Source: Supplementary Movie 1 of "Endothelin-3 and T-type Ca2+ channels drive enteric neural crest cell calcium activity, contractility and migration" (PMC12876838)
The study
Enteric neural crest cells (ENCCs) colonise the mouse gut from its mouth end towards its anal end between about E9.5 and E13.5 and form the enteric nervous system. The authors image calcium in these cells in whole embryonic guts kept alive outside the body, and test what controls it and how it relates to migration.

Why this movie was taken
It is part of the basic description of untreated guts, with no drug added. The guts (Ht-PA::Cre; GCaMP6f) carry the calcium reporter GCaMP6f in neural crest cells and their derivatives (greyscale, brighter when calcium rises) and are held in agarose. After a title card, the migration front is shown at E10.5, E11.5 and E12.5, presumably one after another; the text places the front in the jejunum, at the ileo-cecal junction and in the colon, respectively. The E12.5 part is labelled proximal colon (bottom) and distal colon (top). Spinning-disk microscope, x10; the methods give 1 image per second for at least 3 min. The clock (min:sec) reads 02:59 in the last frame; it probably restarts for each stage. Scale bar 100 µm (E12.5 part).

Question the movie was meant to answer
What calcium activity, if any, do ENCCs at the migration front show, and how does it compare between the three stages?

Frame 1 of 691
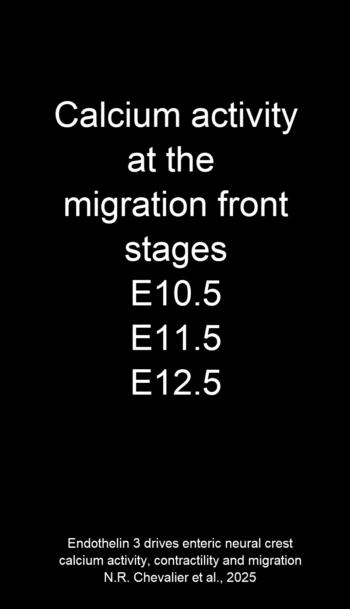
Enteric neural crest cells are the migratory progenitors of the gut's own nervous system. Derived mainly from vagal neural crest, they enter the foregut and advance toward the anus through the mesenchyme as chains and strands, dividing as they go, while some behind the front already begin to become neurons. From other work, GDNF acting through RET promotes their survival, proliferation and advance, while endothelin 3 from the gut mesenchyme, acting through EDNRB, helps keep them undifferentiated and is needed to colonise the distal colon; its loss leaves that segment without ganglia, as in Hirschsprung disease. EDNRB can couple through Gq to phospholipase C and IP3, releasing calcium from the endoplasmic reticulum, so calcium is a plausible link between this ligand and the cells' contractile machinery.

Here, GCaMP6f in the crest lineage will report cytosolic calcium in undrugged guts, asking whether front cells fire, how often, and whether they fire singly or together as the front moves from jejunum to colon. Three minutes suits transients lasting seconds, but is short for following migration.

No cells are visible yet: the title card names the three stages and the paper's endothelin 3 conclusion, which this untreated comparison cannot itself test.

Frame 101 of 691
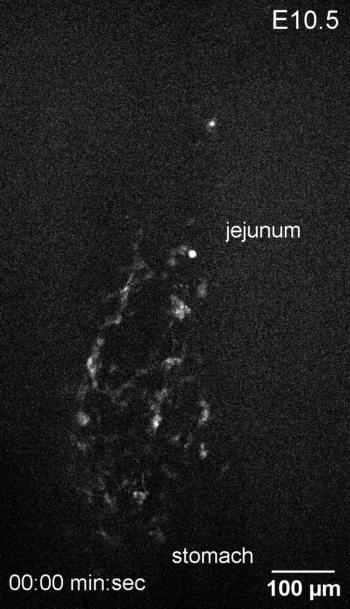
At E10.5 the enteric neural crest cells are entering the jejunum as a loose, open network, with one long strand leading along one side of the gut and smaller clusters and isolated cells beside it. Toward the stomach they are scattered across the gut's width, while the jejunum beyond the leading cells is almost empty of signal, as expected for gut not yet colonised. Thin links between cell bodies suggest that cells keep contact as they advance, which from other work helps chains stay directed, and which could also give calcium signals a route between neighbours.

Cells differ in GCaMP6f brightness, but this opening time point (00:00) cannot separate a transient from differences in reporter level, resting calcium or depth. Two compact, round, very bright spots, one at the front and one about 200 µm ahead, could be firing cells, but are perhaps dying, calcium-loaded cells or debris; a steady signal would argue against transients.

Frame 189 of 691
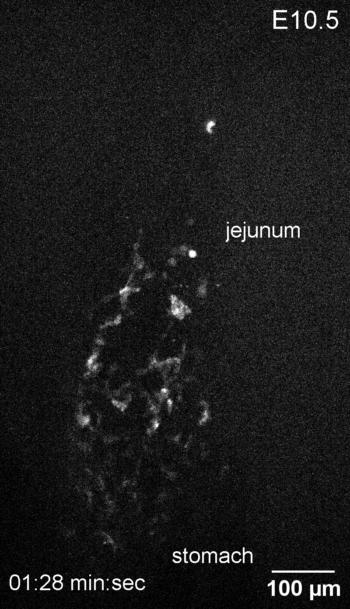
Enteric neural crest cells at the E10.5 front are already active, the leading cells included: single cells and small groups raise and lower calcium at different times, with no wave sweeping the network. Cells at the leading strand's tip peak at 00:28-00:32 and neighbours about 50 µm behind them some 6 s later, which suggests spread between touching cells or a shared trigger. Sites farther back along the strand flare together near 01:22. A cluster just behind the front rises from about 00:54, peaks near 01:04 and is still about half raised at 01:28. Cells farther back flare around 00:10 and 00:24, and one interior cell switches on near 00:50 and stays bright to 01:28. The network does not shift measurably, as expected at tens of micrometres per hour (PMC4101823), so these changes report calcium rather than movement.

Rises lasting ten seconds or more would fit IP3-driven release from the endoplasmic reticulum better than brief action potentials. With this reporter in E11.5 guts, tetrodotoxin left the activity unchanged (PMC11363105), but the source is untested here.

The round front spot stays steady, which favours a dying cell or debris only weakly, because its centre is too bright for a rise to show. The isolated one ahead broadens into a crescent near 00:16 and 01:24, each time for about 15 s, so it probably includes a living, repeatedly firing cell.

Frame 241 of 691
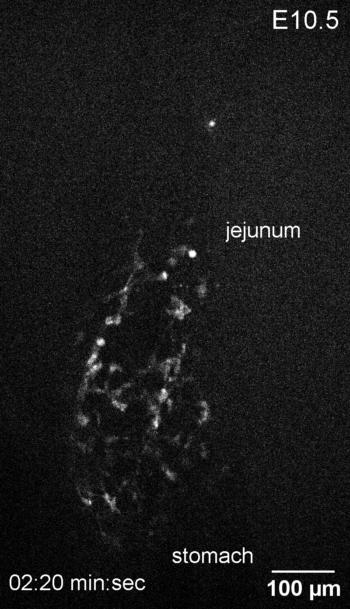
Enteric neural crest cells at the E10.5 front keep firing asynchronously, and their calcium rises last for very different times. A cell farther back peaks near 01:38 and is back at rest by 01:54, whereas a compact cell between the leading strand and the round front spot switches on within seconds at about 01:34 and has lost only about a quarter of its rise by 02:20. It is not alone: the interior cell that switched on near 00:50 is still bright, and two others decline over most of a minute or longer. Because several cells in this network do this, the plateaus more probably reflect store release sustained by calcium entry, or rapid repeated release, than a single dying cell, though that stays possible for any one of them.

The cluster behind the front only returns to rest near 01:50. In the leading strand three sites along about 70 µm then brighten in turn, the foremost creeping up from about 01:54 and the two behind it rising more steeply from about 02:04; the rearmost is already fading at 02:20. This could be local coupling, a shared trigger or coincidence. Cells near the stomach flare from 02:00, so activity is not confined to the leading edge.

The isolated cell ahead is back to a steady small dot by about 01:46, consistent with a finished transient beside a persistently bright body. The strands barely move.

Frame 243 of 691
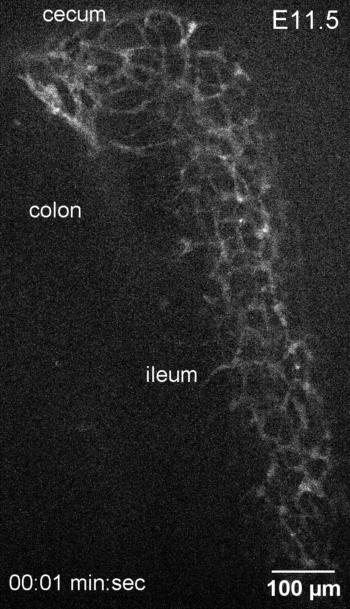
Enteric neural crest cells in this second gut, a day older at E11.5, have joined into a continuous mesh that fills the ileum and reaches the cecum, while the colon beyond is almost empty of GCaMP6f signal. The restarted clock (00:01) confirms a new recording, so the change from sparse strands to a meshwork reflects a day of development, probably through proliferation and new cell contacts as well as advance. The cell-free gaps, mostly about 30-60 µm wide, are probably mesenchyme that the strands grow around.

The densest, brightest strands lie along the cecum's colon-facing edge, probably where cells gather before entering the colon. A few cells and processes project from the ileum's colon-facing side; in other work some crest cells take a short cut across the mesentery to the hindgut, but these could simply be the network's edge.

One time point cannot show firing. Compact, very bright cells look rarer than at E10.5, but display scaling may differ.

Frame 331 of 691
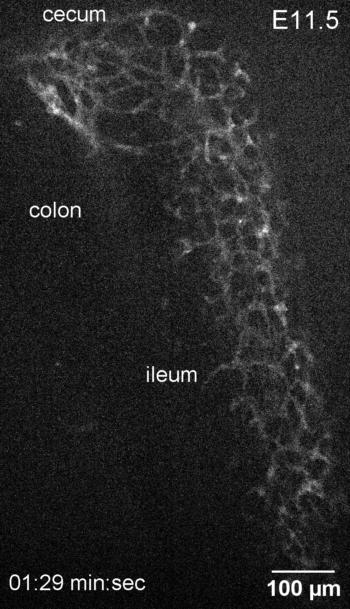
Enteric neural crest cells at the E11.5 front are also firing spontaneously, in local calcium rises scattered through cecum and ileum, with no evident wave. Most last about 10-20 s, and none shows an E10.5-like plateau. The strongest fills a rounded cell on the colon-facing side of the lower ileum from about 00:31, peaking near 00:39. Calcium also fills elongated cells and processes: a zigzag process in the cecum lights at 00:15-00:29, and about 20 s later a branched stretch about 85 µm long flares beside it. That suggests spread between touching cells, or separate firing by neighbours. Along the cecum's outer edge one cell peaks near 01:13 and another about 25 µm away near 01:21, which also hints at local coupling or a shared trigger. Some sites fire more than once: a branched cell near the ileo-cecal junction flares at 00:19 and part of it again, more weakly, near 01:27.

The dense strand facing the colon fires too, with one spot rising by more than half at 01:03, so cells about to enter the colon are active; the rest of that strand is fairly steady, so its overall brightness probably reflects cell density or reporter level.

An elongated cell nearly 300 µm from the ileal mesh flares at about 00:13, revealing a living crest-lineage cell beyond the network, perhaps in mesentery or colon.

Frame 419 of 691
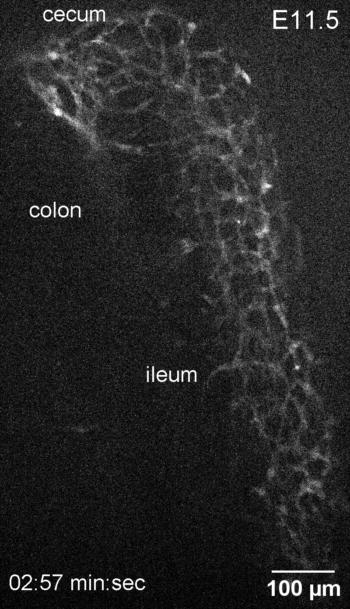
Enteric neural crest cells at the E11.5 front keep firing locally and asynchronously, and no wave becomes evident. A lit process near the ileo-cecal junction at 01:29 is dim by 01:43, when a lower ileal cell flares and then fades by 01:59. At the cecum's outer edge, the body beside the cell that fired at 01:21 lights at about 01:37, and by 02:57 the elongated cell itself is firing again. The branched cell near the junction also repeats, at about 02:22. Individual cells therefore fire again at intervals of one to two minutes, as expected if each has its own slow calcium cycle, although a recurring local trigger would look similar.

At 02:57 the elongated cell and an ileal cell about 180 µm away are bright together, but the strands between them stay dim. Independent firing would produce such coincidences, although a diffusible trigger cannot be excluded.

Spots in and beside the dense colon-facing strand flare several times, near 01:45, 02:04, 02:43 and 02:55, so cells about to enter the colon keep firing. The isolated cell beyond the ileal mesh brightens faintly again near 02:51.

A pinpoint ileal spot shows no transient, so it is probably debris or a dying cell. The mesh keeps its overall layout, so firing needs no visible rearrangement on this timescale.

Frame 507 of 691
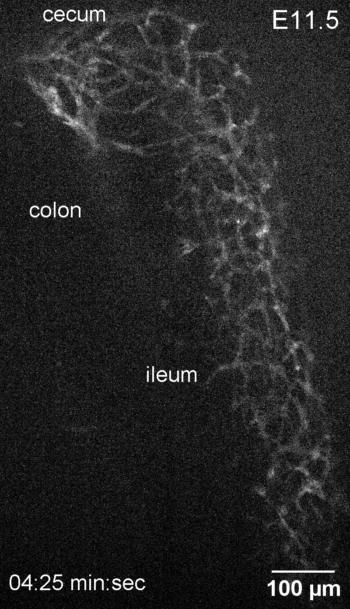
Enteric neural crest cells at the E11.5 front keep firing singly, and near 04:17 a patch of neighbouring cells fires together. This group in the lower ileum, about 75 by 45 µm, starts to brighten near 04:11, peaks at 04:15-04:19 and is back at rest by about 04:25; a cell on its outer side follows about 2 s behind. Such near-simultaneous rises fit tight coupling, fast spread or a shared local trigger better than chance, yet the strands around stay dim and it remains confined.

Elsewhere firing stays scattered and repetitive. At the cecum's outer edge, the elongated cell peaks near 02:59 and the body beside it at 03:05, the same order as at 01:21 and 01:37. The branched cell near the ileo-cecal junction brightens again by 03:27-03:33 and subsides by 03:41, when an ileal cell and a cell in the dense colon-facing strand flare, though far apart. Both are dim by 03:55. The cecal process that lit at 00:21 lights again near 04:13.

Along the ileum's outer edge, a curved cell or process rises from about 03:09 and stays above half height for almost a minute, so a few E11.5 rises are long. A cell about 40 µm away fired some 20 s earlier, so slow neighbour-to-neighbour triggering is possible, but independent firing fits as well.

No strand visibly advances into the colon, so repeated firing is not accompanied by detectable invasion within four minutes.

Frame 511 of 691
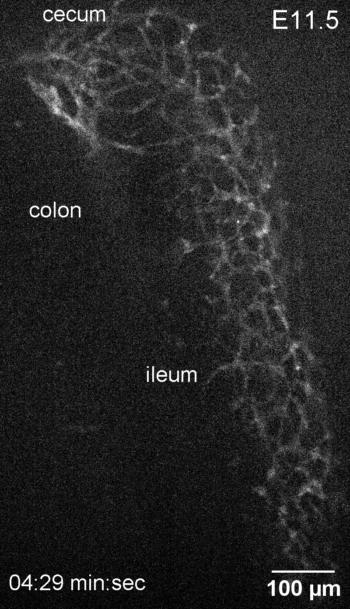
Enteric neural crest cells at the E11.5 front show no clear new calcium transient in these four seconds. The lower ileal group that has just fired is down to its resting level, so its coordinated rise ended within about 15 s and did not recruit the mesh around it. The bright cell along the ileum's outer side stays lit, as does the dense colon-facing strand, and the pinpoint ileal spot remains unchanged. Such gaps between strong flares fit sparse firing rather than a fast common rhythm, although four seconds is too short to measure either.

Fine links look slightly clearer or fainter in places, but no more than over any other four seconds of this recording, so they give no evidence of coordinated calcium entry, release or movement. The same caution applies to faint changes elsewhere, less so to strong single-cell flares. The colon still shows no visible invasion.

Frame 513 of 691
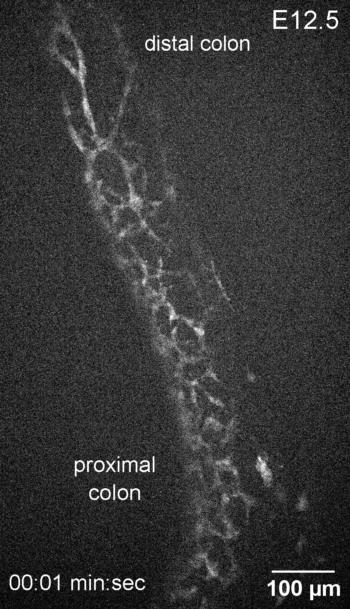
Enteric neural crest cells in this third gut, another day older at E12.5, have colonised the proximal colon, which was almost empty at E11.5, and extend into the distal colon; the clock restarts at 00:01. Behind, they form a mesh with gaps mostly about 30-50 µm wide. Toward the anus it opens into a few long strands, one running some 200 µm and splitting around a loop. This fits a front led by chains, with gaps filled in later by proliferation and new contacts, although the strands reach the field's edge, so the leading cells may lie beyond it.

Several bright bodies lie off the proximal colon's flank, apart from the mesh. Because the Cre marks the whole crest lineage, they could be mesenteric crest cells, nerve-associated cells or extrinsic ganglion cells, rather than part of the colonic front.

Bright cells in the mesh may have high calcium, but one time point cannot separate firing from reporter level or depth.

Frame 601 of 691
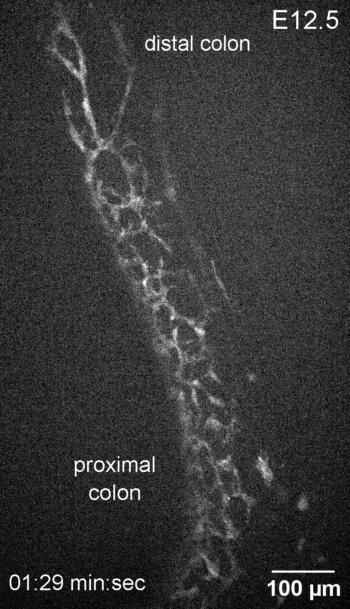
Enteric neural crest cells at E12.5 are also firing spontaneously, so local, asynchronous calcium activity is now visible at all three stages. In the distal colon three separate front sites fire in turn: a spot on the terminal loop peaks at 00:29, the strand branch beside the fork at 00:45, and a cell in the third strand, on the fork's other side, near 00:55. Each rise lasts about 12-20 s, resembling most flares at E11.5. In the mesh behind, a cell in the proximal colon peaks at 00:53 and another, nearer the front, switches on by 01:13 and is still bright at 01:29.

The three front sites lie on different strands, and the stretches between them stay dim, which favours independent firing over a wave. Both leading strands and mesh fire, so neither arrangement is required.

One mesh cell bright at 00:01 has dimmed by 00:17, probably a finishing transient. The bodies off the flank show no clear flare, so their brightness more likely reflects reporter level or sustained calcium. The strands keep their positions, with no visible advance.

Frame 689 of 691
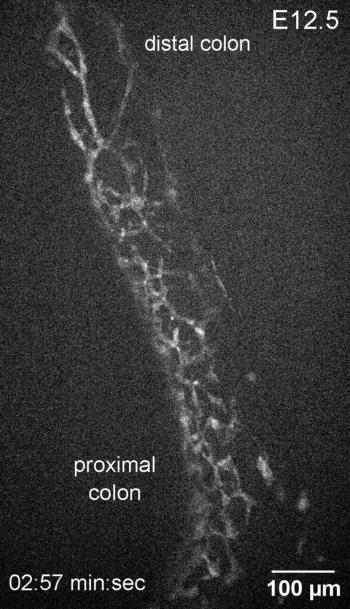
Enteric neural crest cells at E12.5 fire in local clusters as well as singly. In the proximal colon, four cells or processes within about 90 µm of gut length peak between 02:07 and 02:21, the rearmost first. Farther forward an elongated cell brightens by 02:13 and peaks near 02:19; a star-shaped cell about 35 µm away flares strongly at 02:27, a neighbour about 40 µm beyond it at 02:31, and a compact cell a further 40 µm on at 02:45, when the earlier ones have faded. Steps of this size amount to about 4-5 µm per second, which would suit slow spread through contacts or a released messenger such as ATP, or a shared local trigger; independent firing by chance is not excluded.

The front strands fire a second time at the same three sites: the branch beside the fork at 02:21, the third strand near 02:35 and the terminal loop at 02:43. Each repeats after roughly 95-135 s, and the loop, which led the first round, is last in this one. The changed order argues against a wave with a fixed direction and fits cells that each fire again on their own slow cycle. The strands do not visibly advance.

Spontaneous, mostly brief and local calcium rises therefore occur at all three stages, without a network-wide wave, and any role in migration remains untested here.

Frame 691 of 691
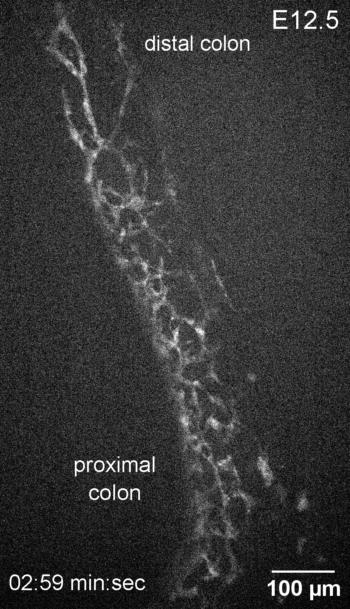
Enteric neural crest cells at the E12.5 front fire no clear new calcium transient in the last two seconds (02:57 to 02:59). The leading strands, the fork behind them and the bright bodies off the proximal colon's flank all keep their signal, so most cells are between rises, as expected if each fires only once every minute or two.

Small differences in fine processes and faint bodies are no larger than over any other two seconds of this recording, so they say nothing about calcium or movement.

The strands stay in place to the end, so the movie shows firing without detectable advance. That does not rule out a role in migration: at the roughly 25-130 µm per hour measured for these cells in other work (PMC4101823), three minutes allows only about one to six micrometres of movement. Linking the two needs longer tracking and perturbation of calcium.

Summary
Enteric neural crest cells colonise the gut from mouth to anus while some behind the front begin to become neurons. GCaMP6f reports their cytosolic calcium in three undrugged guts. At E10.5 (00:00-02:20), a loose network with one leading strand enters the jejunum. Its cells flare at different times, the strand's tip among them (00:28-00:34); a cluster rises from 00:54 to about 01:50, and several cells stay raised for 40 s or more. At E11.5 (00:01-04:29), a continuous mesh fills the ileum and cecum, and scattered cells and processes flare, mostly for 10-20 s; near 04:17 a patch of lower ileal cells fires together. At E12.5 (00:01-02:59), mesh and long strands extend into the distal colon. Three front sites fire at 00:29-00:55 and again at 02:21-02:43, and proximal colon cells fire in clusters at 02:07-02:45. Firing changes within seconds, while the strands show no detectable advance.

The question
The movie answers in good part. Front cells fire spontaneously at all three stages: single cells or small groups rise at different times, with no network-wide wave (E10.5, frames 101-241; E11.5, 243-511; E12.5, 513-691). A wave would have been recognisable: in Supplementary Movie 8, added ATP lights the whole network at once. Activity also appears well behind the front, so it is not special to the leading cells. Per area of lit tissue, rises are about three to ten times denser at E10.5 than at E11.5 or E12.5, which resemble each other, and rises of 40 s or more make up about a fifth of those at E10.5 but only a few per cent at E11.5. With one gut per stage and display scaling, haze and threshold all affecting the count, this is a tentative ranking; traces from several guts would settle it.

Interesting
First, single cells fire repeatedly at their own sites, at intervals of roughly one to two minutes: a branched cell near the ileo-cecal junction at E11.5 (00:19, about 02:22, 03:33, more weakly at 01:27) and all three E12.5 front sites, whose order changes between rounds. This suggests a slow cycle in each cell; confidence is fairly high for the repeats, low for regularity. Longer recordings with interval statistics would test it.

Second, neighbours sometimes fire in sequence or together (E10.5 tip; E11.5 at 04:17; E12.5 at 02:07-02:45). Among the stronger E12.5 rises, pairs 25-60 µm apart start within 6 s more often than with shuffled times (9 against about 3.5), but this excess vanishes when weaker rises are included and is not consistent at the other stages. Coupling is therefore possible, not shown; blocking gap junctions or purinergic receptors, or stimulating one cell, would test it.

Third, long rises at E10.5 occur in several cells, so sustained entry or repeated release is likelier than death alone. In Supplementary Movie 5, chelating external calcium lets firing continue for minutes before it fades, and endothelin 3 then revives it, which fits store release topped up by entry. E11.5 activity is insensitive to tetrodotoxin in other work (PMC11363105). Apparently isolated cells also fire (E10.5 at 00:16 and 01:24; E11.5 at 00:13), so network contact may not be required, though thin processes could be missed.

